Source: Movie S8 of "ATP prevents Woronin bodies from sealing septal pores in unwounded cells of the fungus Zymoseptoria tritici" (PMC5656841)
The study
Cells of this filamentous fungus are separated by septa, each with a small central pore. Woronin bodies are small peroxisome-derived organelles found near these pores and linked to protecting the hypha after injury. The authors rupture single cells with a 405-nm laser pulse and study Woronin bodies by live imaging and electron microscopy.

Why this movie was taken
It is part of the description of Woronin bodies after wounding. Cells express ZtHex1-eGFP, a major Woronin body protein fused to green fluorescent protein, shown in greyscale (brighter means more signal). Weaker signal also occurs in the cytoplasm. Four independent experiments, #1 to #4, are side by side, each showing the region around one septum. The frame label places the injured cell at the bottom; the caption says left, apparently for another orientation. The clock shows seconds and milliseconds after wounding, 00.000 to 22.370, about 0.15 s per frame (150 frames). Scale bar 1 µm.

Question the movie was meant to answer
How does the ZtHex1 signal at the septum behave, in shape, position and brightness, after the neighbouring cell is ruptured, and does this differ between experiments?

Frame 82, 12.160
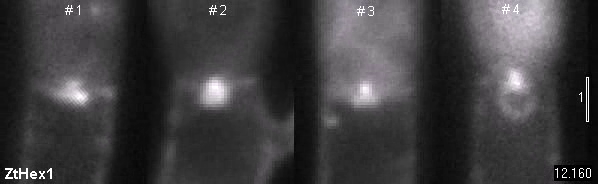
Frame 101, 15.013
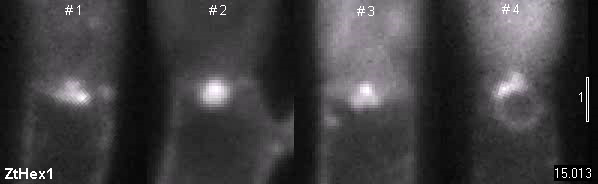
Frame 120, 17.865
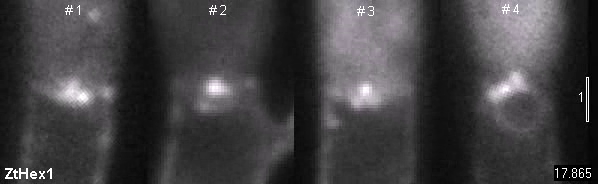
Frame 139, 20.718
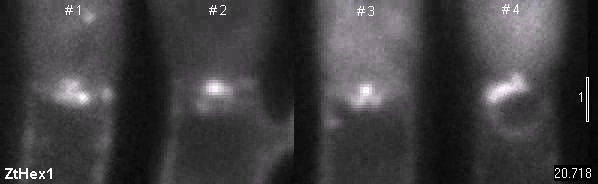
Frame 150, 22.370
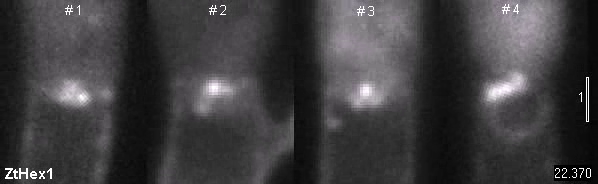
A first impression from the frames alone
ZtHex1 takes a similar wedge shape, narrow toward the survivor and broad on the drained side. Seen: after drainage, #3 has a small upper point over a base that widens and later shows two side lobes; #4 forms a triangle capping the ring at about 11–13 s before it becomes a bar; #1 becomes an upper shoulder over a wider base with a brighter lower spot. Established from the earlier notes: plugging is described as mostly from the intact side (PMC5745230). Inference: some Woronin body material may be pushed through or around the pore and spread on the injured side, or each septum may carry a bleb of different size whose neck holds ZtHex1, with the bleb in #3 too small to resolve. Injured-side Woronin bodies settling against the septum could look the same.

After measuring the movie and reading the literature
Woronin body signal flares differently at each septum
After a neighbouring fungal cell is burst, the plug signal settles into a lasting wedge, wide towards the dead cell, at only one of the four septa filmed; the others taper briefly or weakly, and where the wide part comes from was not tested by any label.

When a Zymoseptoria cell is burst, Woronin bodies beside its septum plug the pore. The first reader saw the plug signal in three of four experiments take one shape: narrow towards the survivor, broad towards the drained cell. The decisive test, a septal marker or side-specific label, cannot be run on this movie, so where the broad part lies and comes from is untested.

A clear, lasting wedge is present in one of the three named panels. In #3 the focus has parallel sides until about frame 60; then its base widens from about 13 to 24 px (0.65 µm) while the top stays at 12 px, and a second script agrees (1.9 and 1.7). In #4 a triangle over the ring is clear but lasts from about frame 69 to 90 before it becomes a bar. In #1 the late taper is 1.1-1.2 or 1.5 depending on centring. The measure also gave 1.6 in Movie S6 before wounding, where no wedge is visible, so only #3 is secure. No lasting wedge occurs at eight other septa measured; two of five in Movie S7 taper briefly.

A shared mechanism is not supported. In #3 a lower component already lies 0.4 µm below the upper before drainage, and the pair drops together. While the base widens, its signal relative to the apex does not rise (0.95 to 0.84), but the share outside its central 9 px goes from 0.49 to 0.68. This fits bodies already below the apex spreading sideways. Against this, the same ratio rises from about 0.73 to 0.95 at the drainage step, so some transfer through the pore is possible, and the base lies on the cytoplasm edge, so its side is unresolved. In #4 the triangle sits on a growing balloon; the paper shows such balloons carry the membrane protein Sso1, though not in this cell.

The main rival for #3 is a small bleb. The paper's micrographs show a body in the pore with a bulge on the dead side (Fig 1d) or a neck and two-lobed balloon (Fig 2j). No ring appears in #3, so I rank this second, at about 30% against 50%.

The source paper already reports rearrangement in #1 and #3 and balloons in #2 and #4, and Fig 2h apparently plots #4. My searches found no closer report. What remains is a measured detail of one septum within a reported event, and it is of low interest.

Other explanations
(a) A small bleb or balloon below resolution in #3. For: the paper's EM shows a survivor-side body in the pore with a small membrane bulge on the dead side (Fig 1d) and a body, narrow neck and two-lobed balloon (Fig 2j); widening is slow and follows drainage; the lower/upper ratio rises at drainage. Against: no ring or lumen, no advance into the drained cell after about frame 60, no gain during widening. About 30%. 
(b) Survivor-side Woronin body material pushed through the pore. For: the rise in lower/upper at drainage (0.72-0.75 to 0.95), and Fig 2j's legend says pressure changes the organelle's shape. Against: the widening itself brings no gain. About 15%. 
(c) Optics or display: autoscaling cannot widen the base while the apex stays at 12 px in the same frame, but septum tilt, focus, or the false positive of the measure seen in S6 could contribute. About 5% for #3, substantial for #1. 
(d) Injured-side bodies merging into the pore (12.3% of experiments in the paper): in #4 two foci 0.48-0.50 µm apart merge at about frames 50-60, before the balloon, so both pools may form its cap.

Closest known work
Nearest: PMC5656841 (opened; the source): same panels, rearrangement and balloons reported, EM of a body in the pore with bulge or balloon. What is left as new is only the measured taper of #3 and the sideways redistribution at a constant lower/upper share, at one septum. PMC5745230 (opened in passages): review of the same data; about 85% of pores closed from the intact side, injured-side bodies remain associated; no wedge in the passages read. PMC10023807 (opened in passages): Aspergillus oryzae plugging screen, suggests plasma membrane resealing after plugging; no wedge in the passages read. PMC5345055 and PMC2690989 (abstracts only): Lah/Leashin tethers, a possible reason injured-side bodies stay.

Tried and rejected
Contour width starting at y=60 clipped the early foci of #1, #2 and #4; those frames were remeasured in a check. Two-component fits for #4 after ring formation and #1 late were unstable and are not used. Sso1-referenced offsets in file s009 jumped between blocks. The steepest-drop septum estimate failed in #4. The width ratio gave a false 1.64 in S6 before wounding. The earlier statement that the base in #3 gains nothing was narrowed: it holds during widening, not at the drainage step.

